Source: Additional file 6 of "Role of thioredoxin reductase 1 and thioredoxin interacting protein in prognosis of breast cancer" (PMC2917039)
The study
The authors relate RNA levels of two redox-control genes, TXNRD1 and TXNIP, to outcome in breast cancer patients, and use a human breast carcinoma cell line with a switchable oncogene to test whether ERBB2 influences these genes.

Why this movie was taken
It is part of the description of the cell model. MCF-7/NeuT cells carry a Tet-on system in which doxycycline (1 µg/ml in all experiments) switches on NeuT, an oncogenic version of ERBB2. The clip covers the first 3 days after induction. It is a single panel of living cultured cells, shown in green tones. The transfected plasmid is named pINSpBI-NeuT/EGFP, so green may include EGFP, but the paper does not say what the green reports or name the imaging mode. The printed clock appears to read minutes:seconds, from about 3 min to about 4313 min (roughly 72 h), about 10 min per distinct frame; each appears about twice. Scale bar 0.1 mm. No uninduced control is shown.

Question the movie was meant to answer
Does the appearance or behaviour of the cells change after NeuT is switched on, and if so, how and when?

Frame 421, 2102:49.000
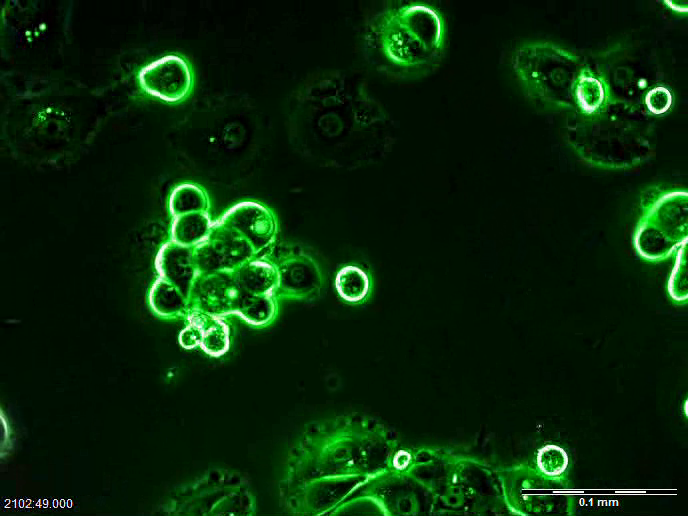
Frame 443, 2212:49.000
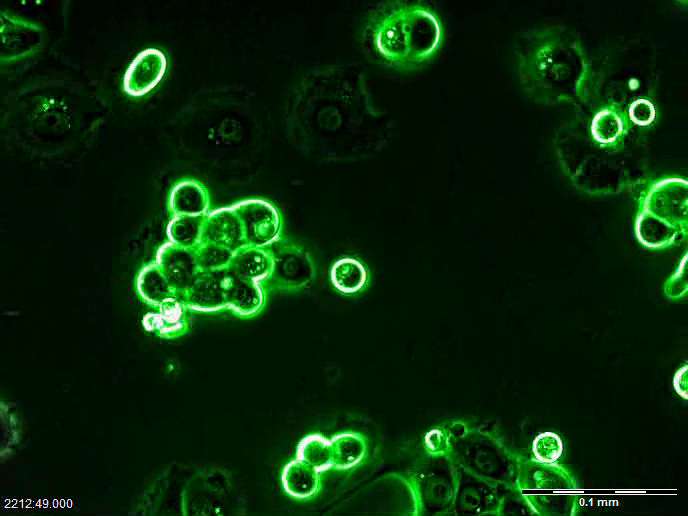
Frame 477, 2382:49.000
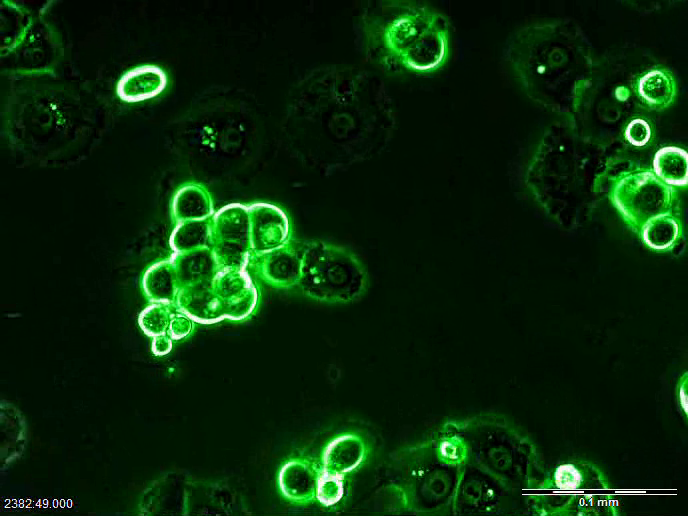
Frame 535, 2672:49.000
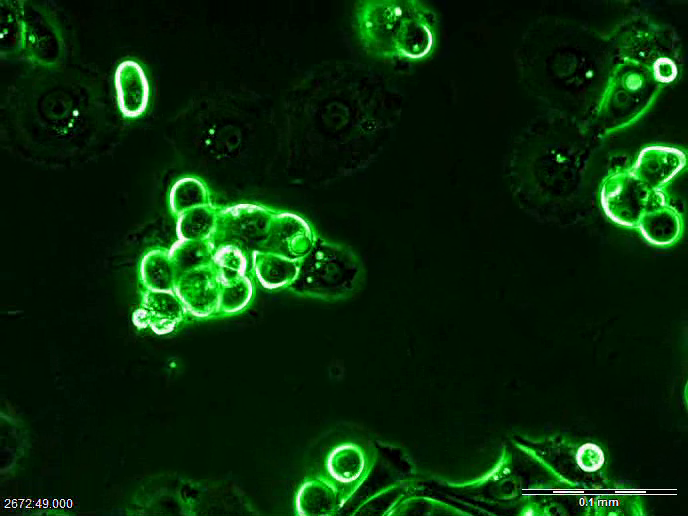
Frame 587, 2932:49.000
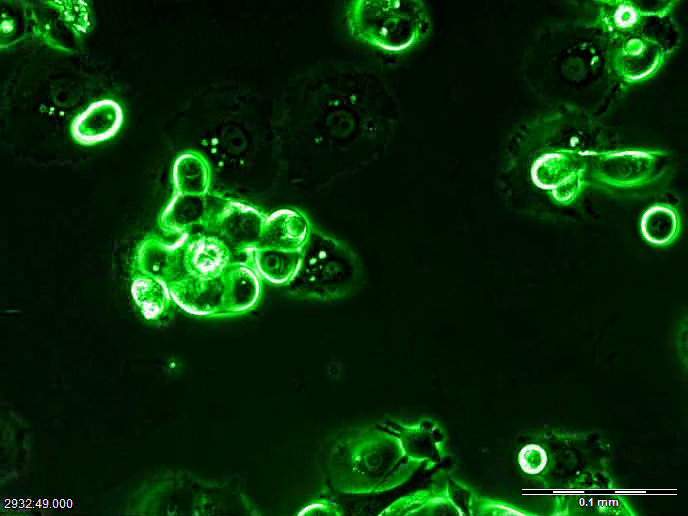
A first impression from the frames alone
A weakly anchored cell stays a capsule shape for about 37 h, notches twice, then flattens and leaves a separate round body about 20 µm across. Seen: the cell turns repeatedly without spreading and stays elongated rather than spherical. It becomes kidney-shaped near 50-53 h, fills in, and notches again near 60 h. It gains an internal curved boundary from about 69 h and flattens within 20-30 min near 70.5 h, leaving a round body in or on the flat cell. Established: a single detached cell under uniform cortical tension should become a sphere. Inference: the long-lived capsule may never have been one simple cell. A cell-in-cell pair, a tight doublet, a cell from failed division or one with a giant vacuole would explain the elongation, the recurring notch and the body left behind. MCF-7 is a line in which entosis has been described in other work.

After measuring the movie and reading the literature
Drifting capsule-shaped cell spreads, exposing a round body
In one movie, one large loose breast cancer cell (or tight cell pair) stayed mostly capsule-shaped for about 37 hours, then flattened within about 20 minutes around a round body some 20 micrometres across that had become visible inside it only about 1.5 hours earlier; what the body is was not tested.

What cannot be tested comes first: without labels, a z-stack or an uninduced control, this movie cannot say what the body is or whether NeuT has anything to do with it. The case is one object in one movie.

What is seen is sound. A bright-edged, loosely attached cell enters at the left about 33 h after induction. It wanders and turns for about 37 h. Its outline is near-round in only 5 of 222 tracked frames, with a median aspect ratio of 1.39, while two of two clean lone-cell controls gave 1.04 and 1.07; two other controls were too noisy to use. Its area, 981 µm2, is about 1.5 times that of the lone cells. It becomes kidney-shaped at 51-53 h, is notched again near 60 h, and shows further pear shapes, so 'twice' is an undercount. Between frames 845 and 849, 20 min, it flattens around a round body 18-21 µm across in 10 of 10 fitted frames.

The body lies inside the outline when first seen. It was not visible earlier: the interior is dark at 811-825 and brightens at 827-831. Halo glare could have hidden it, and local sharpness rose by about a third around its appearance, so 'appearance' may partly be visibility. The link between the long capsule shape and the later body is therefore not shown.

The leading reading, at 35%, is a giant vacuole. Other cells here carry phase-bright vacuoles that grow and appear to merge, and one island cell grows a droplet into a 9-10 µm disc. Against it, the body is dimmer, usually grainier and about twice as wide. Cell-in-cell, a doublet, and the host nucleus each keep about 20%. I withdraw my earlier size argument against the nucleus, since the fits scattered from 9 to 21 µm; brightness still counts against it. The elongation fits a doublet best: a visible one has the same aspect ratio, though a larger area and a clearer cleft.

The source paper mentions only 'phenotypical changes' in this clip; Figure 5 and Additional files 7-9 contain no cell images. The nearest opened paper reports doxorubicin-senescent MCF-7 cells that engulf neighbours and keep massive vacuoles for hours; detached mammary cells with one giant vacuole are also known. What is left as new is one unlabelled time course under NeuT, of low interest without labels and repeats.

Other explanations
All untested by label.
Cell-in-cell (entosis or engulfment), about 20%. For: rimmed 18-21 µm body, darker patch at 839, enclosed in projection when the outer cell spreads; MCF7 enter entosis when detached; doxorubicin-senescent MCF-7 engulf neighbours. Against: no entry, second nucleus or crescent nucleus seen; body not visible before about 69 h.

Tight doublet or failed division, one partner spreading under or around the other, about 20%. For: about 1.5 times a lone cell's area, same aspect ratio as the known doublet, two dark lobes at 629-633, faint division at 713-737. Against: the known doublet shows a clear cleft or septum in most frames; the capsule rarely does, and its area is smaller (981 against 1351 µm2); the body lacks a rounded cell's strong halo.

Host nucleus seen as a dome, with droplets around it, about 20%. My first report called the body larger than nearby nuclei; the check did not support that. Automatic nucleus fits scattered from 9 to 21 µm, so size does not decide. For: overlapping size, droplets ring another nucleus, darker patch. Against: the neighbouring flat-cell nucleus is dim (23-26 against 164-215), and the body keeps its size and rim from 849 to 863, over an hour after flattening. The cell leaves the frame, so a separate nucleus could not be sought.

Outside arrival or focus/compression artefact, about 5%: the body persists in 10 of 10 fitted frames and lies inside the outline, but focus did shift.

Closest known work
Nearest: PMC10669708 (opened, passages): doxorubicin-senescent MCF-7 engulf neighbours; a massive vacuole persists 12-15 h, then shrinks. Same line, senescence and a large compartment; differs in trigger, and engulfment was shown. What is left: only this time course, one object under NeuT induction, 37 h as a capsule, then spreading.
PMC11542918 (opened, passages): suspended MCF-10A cells form one giant vacuole after actin disruption, distinct from entosis; reattachment imaged. Same theme; other line and drug.
PMC7948989 (opened, passages): senescence-associated vacuoles by LY6D and Ras-dependent macropinocytosis in U2OS; fits the vacuoles, not this body in particular.
PMC9632905 (opened, passages): live imaging of engulfment by senescent MCF-7, with rounded, detached predators.
PMC12524069 (opened, passages): MCF7 entosis under matrix deprivation.
PMC10095369 (opened, passages): entotic figures correlate with HER2 in breast tumours; static tissue.
None of the retrieved passages describes this sequence after NeuT induction; the search was limited.

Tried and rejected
First tracking run missed the capsule at 405-575 because of a wrong seed; rerun without misses. Two lone-cell controls were unusable. Outside arrival: not supported. Island-cell body as a second cell-in-cell: not supported, it grows gradually from a droplet. Top doublet as cell-in-cell: a cleft between two cells remains, no clear complete internalisation. Body visible throughout the capsule phase: not supported. Nucleus excluded by size: withdrawn, fits too scattered. Granularity as a discriminator from vacuoles: suggestive, ranges overlap. Stable focus through the event: not supported, a local sharpness measure rose about a third, though droplet changes could contribute.

